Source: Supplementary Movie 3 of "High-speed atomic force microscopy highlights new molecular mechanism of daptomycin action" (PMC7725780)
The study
The authors use high-speed atomic force microscopy (HS-AFM), with electron and optical microscopy, to study how the lipopeptide antibiotic daptomycin acts on bacteria, lipid vesicles and supported lipid membranes.

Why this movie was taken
It follows the first minutes after a membrane is exposed to daptomycin above the minimal inhibitory concentration (20 µM; the inhibitory concentration is 3.1 µM). The sample is cell-free: a patch of bilayer of one lipid, POPG, adsorbed on flat mica, in buffer with 1.25 mM calcium at 37 °C. There is no label; colour reports surface height only, with a full scale of 16 nm (no colour bar is shown; brighter appears to be higher). One panel, a square field of 400 x 400 nm (300 x 300 pixels), with black margins left and right that are not data. The field includes the border of the membrane patch. The supplement gives 456 ms per frame; the related figure gives 1530 ms, so the timing is uncertain. No clock or scale bar is printed.

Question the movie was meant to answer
What does the membrane surface look like soon after exposure to a high daptomycin dose, and does it change or move over time, and where?

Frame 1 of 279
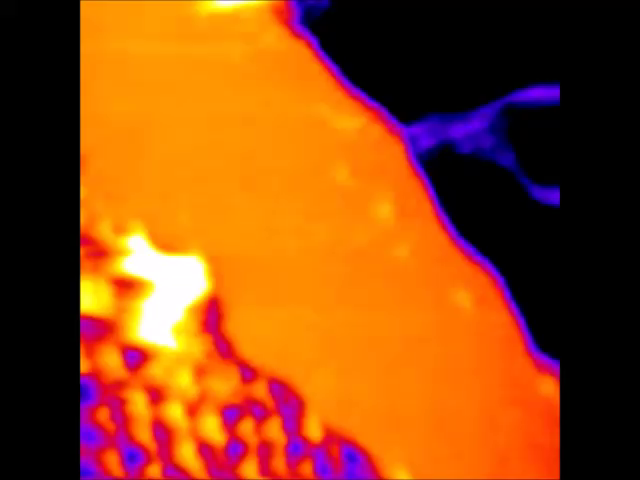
The system is a membrane reduced to one lipid: POPG on mica, standing in for the phosphatidylglycerol-rich membrane daptomycin attacks in Gram-positive bacteria. POPG is fluid at 37 °C, so its molecules should diffuse freely within each leaflet. From other work, daptomycin binds such membranes within milliseconds, then inserts over minutes by forming a calcium complex with two phosphatidylglycerols [PMC12129450]. With no proteins, cell wall or metabolism present, any remodelling must come from lipid, drug, calcium and support.

Most of the membrane is a continuous, smooth plateau ending in a sharp step, probably down to mica. On the stated height scale the step is about 10 nm, roughly twice one hydrated bilayer, so this sheet may be more than a single bilayer. A few faint bumps, 1–2 nm high, sit near that edge; height cannot say whether they are drug clusters or undulations of the lipid. The thin strands beyond the edge stand only 2–4 nm tall, closer to a single bilayer.

The opposite corner has already left the flat state. Its mounds and pits form a fairly regular lattice, with rows about 28 nm apart, beside a much taller mass. The movie's legend identifies this as an Im3m cubic phase, a continuous bilayer folded into saddle-shaped surfaces. In phosphatidylglycerol–monoolein mixtures calcium alone favours such negative curvature [PMC2320977], so without a frame before the drug its origin stays open.

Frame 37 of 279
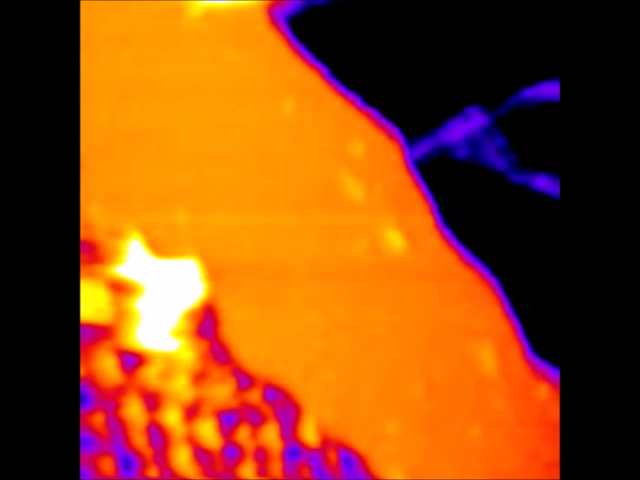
The sheet is holding together while small bumps travel on it, so what changes here is lateral movement rather than breakdown. The bumps lie in a band about 45 nm inside the membrane edge. Relative to the lattice in the opposite corner they shift mainly toward the lower margin, with a weaker outward component, which is more ordered than random wandering. The movie's legend calls such features ripples and reads their motion as a flow of material. Two neighbours become a single taller bump about midway through the interval, consistent with merging, though one may simply have moved away. The tallest bump shifts about 20 nm in roughly 5.5 s (18 s with the slower timing), since each scan fills three frames of the file. That is far slower than free lipid diffusion, so the bumps are collective structures rather than single molecules. Pushing by the tip cannot be excluded.

Beyond the edge, the low strand's broad junction with the membrane narrows to a thin neck, so this attached material is also rearranging. The border itself stays put once the drift of the whole field is removed. The cubic lattice keeps its pattern and gives no sign of spreading into the plateau.

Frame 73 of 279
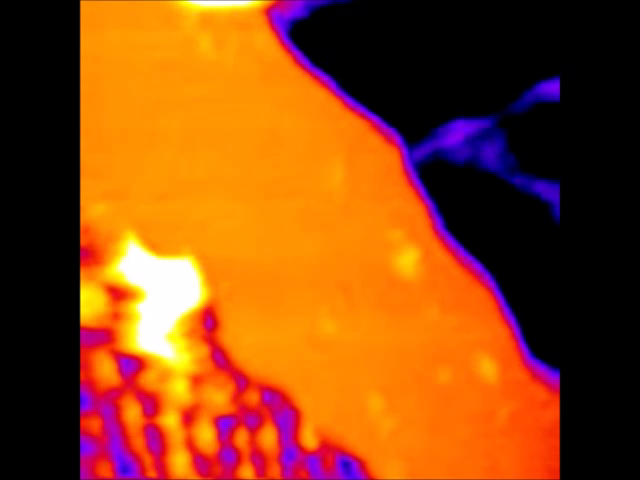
The bumps are regrouping on an otherwise intact membrane while fainter ones begin to arrive from the interior. Near the mid-margin, two separate bumps give way to a diffuse patch about halfway through the interval, then to one broader, taller bump that persists with a small neighbour. This sequence fits coalescence better than the earlier pair did, although exchange with unseen material remains possible. The bump near the upper margin fades. Fainter ones now appear over 100 nm inside the sheet, so they are not confined to a marginal band, and those that can be followed move toward the edge by 3–5 nm per scan. The interior, on the side of the cubic lattice, therefore looks like a source for the marginal bumps.

The main border holds, so there is no visible loss of membrane here. Outside it, one strand extends slightly at its far end, showing that this thin material still moves along the mica. In the cubic corner, a pit beside the tall mass narrows, probably as neighbouring fluid lipid moves in. The lattice has local freedom, but it is not advancing into the plateau.

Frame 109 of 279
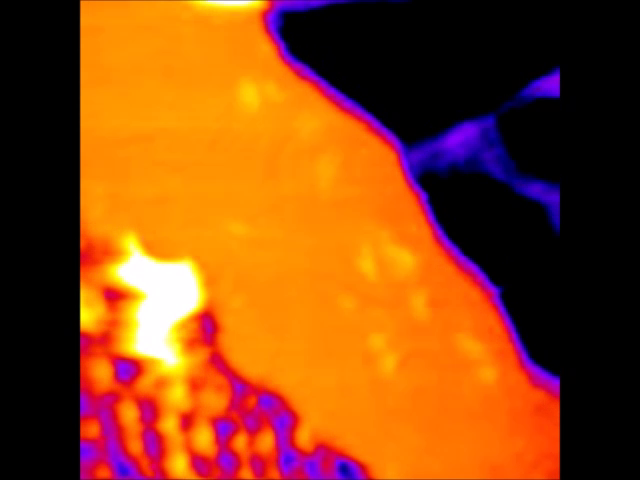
The membrane now carries roughly twice as many bumps as at the start of the interval, and they are being supplied from inside the sheet. Faint bumps first seen 100 nm or more from the edge travel outward a few nanometres per scan and collect in the band about 45 nm inside it. This directed supply explains the rise better than new daptomycin binding at the margin, although continued binding in the interior could still generate the bumps.

The broad mid-margin bump remains a single tall object for most of the interval. It ends beside a second, narrower patch, which has arrived from the interior rather than split from it, and smaller bumps gather around the pair. The margin is therefore acting as a collecting zone, where the movement slows.

On the mica, the strand's thin upper link breaks about halfway through and then re-forms, so it is fluid enough to reconnect. The main border and the cubic lattice hold their positions: more bumps have not brought visible holes or spreading disorder. The pit beside the tall mass narrows further at first, then reopens.

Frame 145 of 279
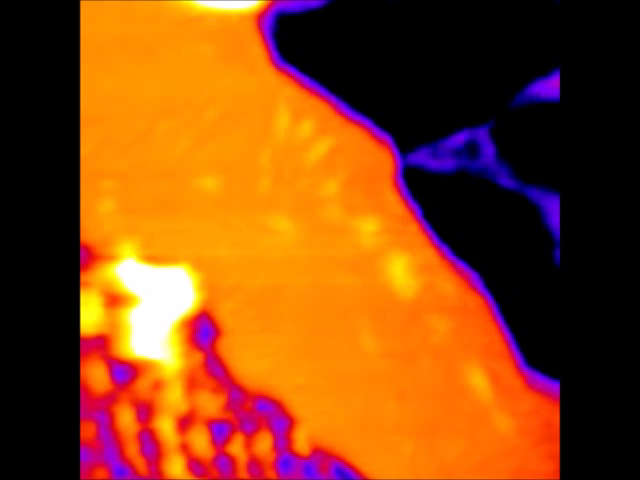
The outward stream of bumps is now at its strongest, crossing the sheet toward the margin at about 4–6 nm per scan, roughly 10 nm/s (3 nm/s with the slower timing). Bumps in the upper sheet also move down along the edge while those in the lower sheet move slightly up it, so the flow converges on the mid-margin. Neither scanner drift nor simple dragging by the tip readily gives opposite movements on the two sides. Around the mid-margin the bumps first spread into many small ones, then larger ones dominate from about halfway through, ending with one tall bump. More bumps occupy the upper sheet, and several are elongated there.

The membrane margin just below the strand's attachment pulls back by about 7 nm, the first real movement of this stretch of border. The strand's attachment shrinks to a point, and its body thins until a distinct hole appears at the end. Its upper link flickers, then opens. This thin film is probably dewetting or redistributing, with tip disturbance possible.

The pit beside the tall mass widens well beyond its starting size and deepens, so lipid is leaving that spot. The cubic lattice still does not invade the plateau.

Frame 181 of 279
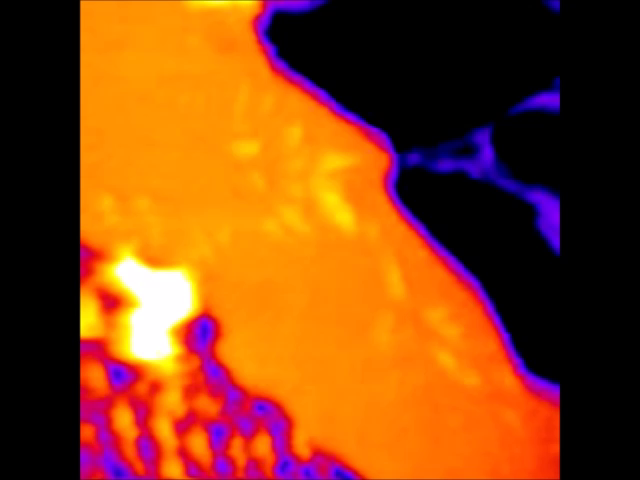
The bumps keep flowing outward and pile up facing the strand's attachment, on an intact membrane. The tall mid-margin cluster persists at first, creeps up the margin and stretches toward the group above it about halfway through. It then disappears within one scan as that group becomes larger, forming a branched patch. The patch covers about as much area as the two did together, which favours transfer along the sheet, though the step itself is too quick to follow. Elongated bumps lie side by side like true ripples, fanning in toward the patch, while others accumulate near the lower margin. Neighbours stretch in different directions, so scan motion alone explains their shape poorly. The convergence is what a local sink near the attachment would produce; the legend describes the flow as ending at a tubulation, which is probably this strand.

The strand keeps thinning: its upper arm and attachment fade, and the hole between its arms lengthens. Its upper link reconnects faintly early on, then stays open. Beside the weakening attachment, the membrane edge retreats by a further 6 nm or so, leaving a notch. This is local rearrangement rather than breakdown. The pit beside the tall mass widens and deepens again, but the cubic lattice does not advance.

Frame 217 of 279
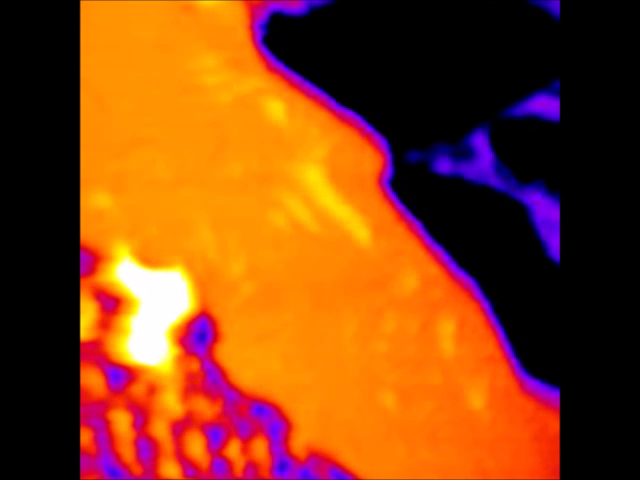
The collected material is becoming longer and more aligned on a still-continuous membrane, while ripples go on arriving from the interior, more slowly than before. The branched mid-margin patch draws out by about halfway through into a narrow ridge that ends roughly 90 nm long, with shorter ridges on its inner side, all running nearly parallel to the membrane edge. Its persistence over many scans supports real elongation. Incoming ripples stacking up against a boundary would align this way, although repeated tip sweeps could help. Above it, one bump advances stepwise toward the upper margin, about 40 nm in total, which favours lateral movement over release and rebinding. Near the lower margin, bumps fade and re-form as small scattered ones, so stability differs between places.

On the mica, the strand's link to the membrane thins steadily and opens into a gap about three-quarters of the way through. The hole in its body shrinks as the body becomes more compact and taller, so the film is now retracting and redistributing. The ridge persists after the link is lost, so whatever holds it at the margin does not need that visible connection. The edge notch persists without deepening, and the cubic lattice stays in place.

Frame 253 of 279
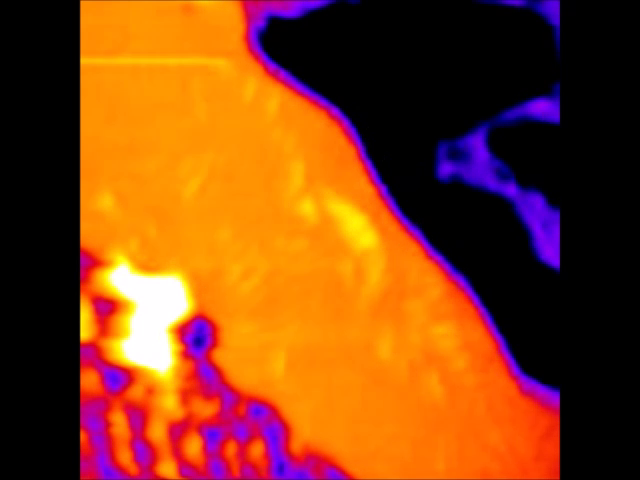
The membrane margin relaxes: the shoulder that made the edge notch flattens, and the notch has vanished by about five-sixths of the way through. That stretch of border retreats by roughly 15 nm beyond the drift of the field. The shoulder shrinks slowly at first and then faster, as the last thread of the strand pointing at it disappears. Line tension would favour such smoothing once a tether or surface pinning is lost, but a nudge from the tip could also release it. The notch was therefore a reversible change in edge shape, not incipient breakdown.

The strand pulls back into a blunt end around a small hole, while its upper link, open until now, re-forms and thickens. Lipid or drug is probably still flowing within this film.

On the continuous membrane, the long ridge slides about 35 nm toward the lower margin and becomes shorter for a time and broader, and its parallel neighbours largely dissolve. The alignment was thus transient, pointing to loosely held material. Small ripples still drift outward across the lower sheet and stop in the same marginal band. The cubic lattice does not spread.

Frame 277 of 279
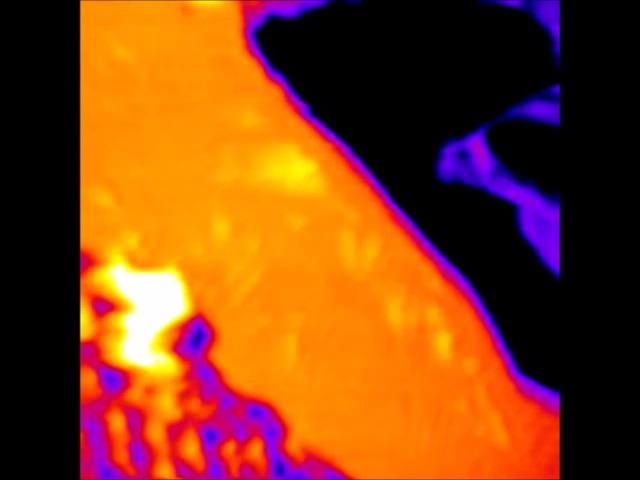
The membrane margin keeps relaxing towards a straighter line. The straightening now travels up the border: the remaining shoulder above the old attachment flattens by roughly 10 nm beyond drift, first close to that point and later higher up, while the lower border stays fixed. It continues with the strand already detached, which fits line tension acting on an untethered edge, though tip influence remains possible.

The marginal material shows its clearest transfer yet. The ridge shortens as a second cluster grows farther up the margin; a bent bridge joins them before halfway, then the upper patch broadens while the lower one dwindles. The result is one broad patch about 3 nm above the plateau, some 70 nm up the margin from where the ridge lay. The visible bridge favours material moving along the sheet over release and rebinding, although some exchange with solution could still contribute. Meanwhile ripples keep moving outward across the sheet at 2–3 nm per scan, so the supply has not stopped.

On the mica, the strand's blunt end becomes taller around its hole, probably as retracting film accumulates. The tall mass erodes beside its neighbouring pit, but the cubic lattice does not spread and no holes open in the plateau.

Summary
The system is fluid, anionic POPG on mica, exposed to daptomycin with calcium. From other work, the drug inserts over minutes by forming a calcium complex with two phosphatidylglycerols [PMC12129450]. Each scan fills three frames of the file, so times use 456 ms per scan, with 1530 ms in brackets, and the movie spans about 42 s (142 s). The sheet starts almost smooth, with a few faint bumps near its margin; one corner is already folded into a regular lattice, which the legend calls an Im3m cubic phase. The main event is a directed movement: small ripples cross the sheet from the lattice side to the margin at about 4 nm per scan, near 9 nm/s (3 nm/s), and collect about 45 nm inside the edge. Their number roughly doubles by 16 s (55 s), and they converge on the stretch facing a thin strand on the mica. There they form a branched patch, then a 90 nm ridge by 33 s (110 s), and finally a broad patch farther up the margin. The strand detaches and retracts, and the nearby edge straightens. The lattice never spreads, but its average height falls by about 1 nm. The plateau shows no visible holes.

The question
The movie answers this largely. The membrane stays continuous while low ripples appear, move and change shape on it, and their motion is a flow from the interior to the margin: of 45 bumps that could be followed for nine or more scans, 36 moved outward by more than 8 nm and none inward (most clearly between frames 73 and 181). The whole field drifts about 25 nm the opposite way, which partly hides this by eye. The border is fixed except around the strand's attachment, where a notch forms (frames 109 to 181) and later straightens (frames 217 to 277). The legend reads the ripples as a flow of material from the cubic phase to a tubulation, which is probably the strand. The movie does not show that daptomycin causes it: there is no untreated or pre-exposure sequence, height cannot identify the ripples, a travelling undulation could look like material, and the speeds depend on an uncertain scan time.

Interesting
First, the ripples move outward together, and along the edge those above and below the mid-margin converge. I am confident of the direction, because drift and simple tip dragging would not give opposite movements on the two sides. I am less sure that lipid mass is carried. Labelled lipid and daptomycin, or rotating the scan direction, would test this.

Second, the ripples stop about 45 nm from the edge, pile up opposite the attachment and keep arriving after the strand detaches at about three-quarters of the movie, while the edge straightens. A sink at the strand, with line tension on the freed edge, would explain the convergence and the smoothing, but not the continued supply. I am sure of the sequence, less of causality. Severing strands deliberately, and imaging drug-free edges, would help.

Third, the cubic lattice keeps its border and spacing yet slowly sinks, and the pit beside the tall mass more than doubles in area, as expected if the lattice feeds the flow. I am moderately sure of the loss, unsure where it goes. Imaging the same site before drug, and varying calcium, which by itself favours such curvature in phosphatidylglycerol mixtures [PMC2320977], would separate drug from salt.

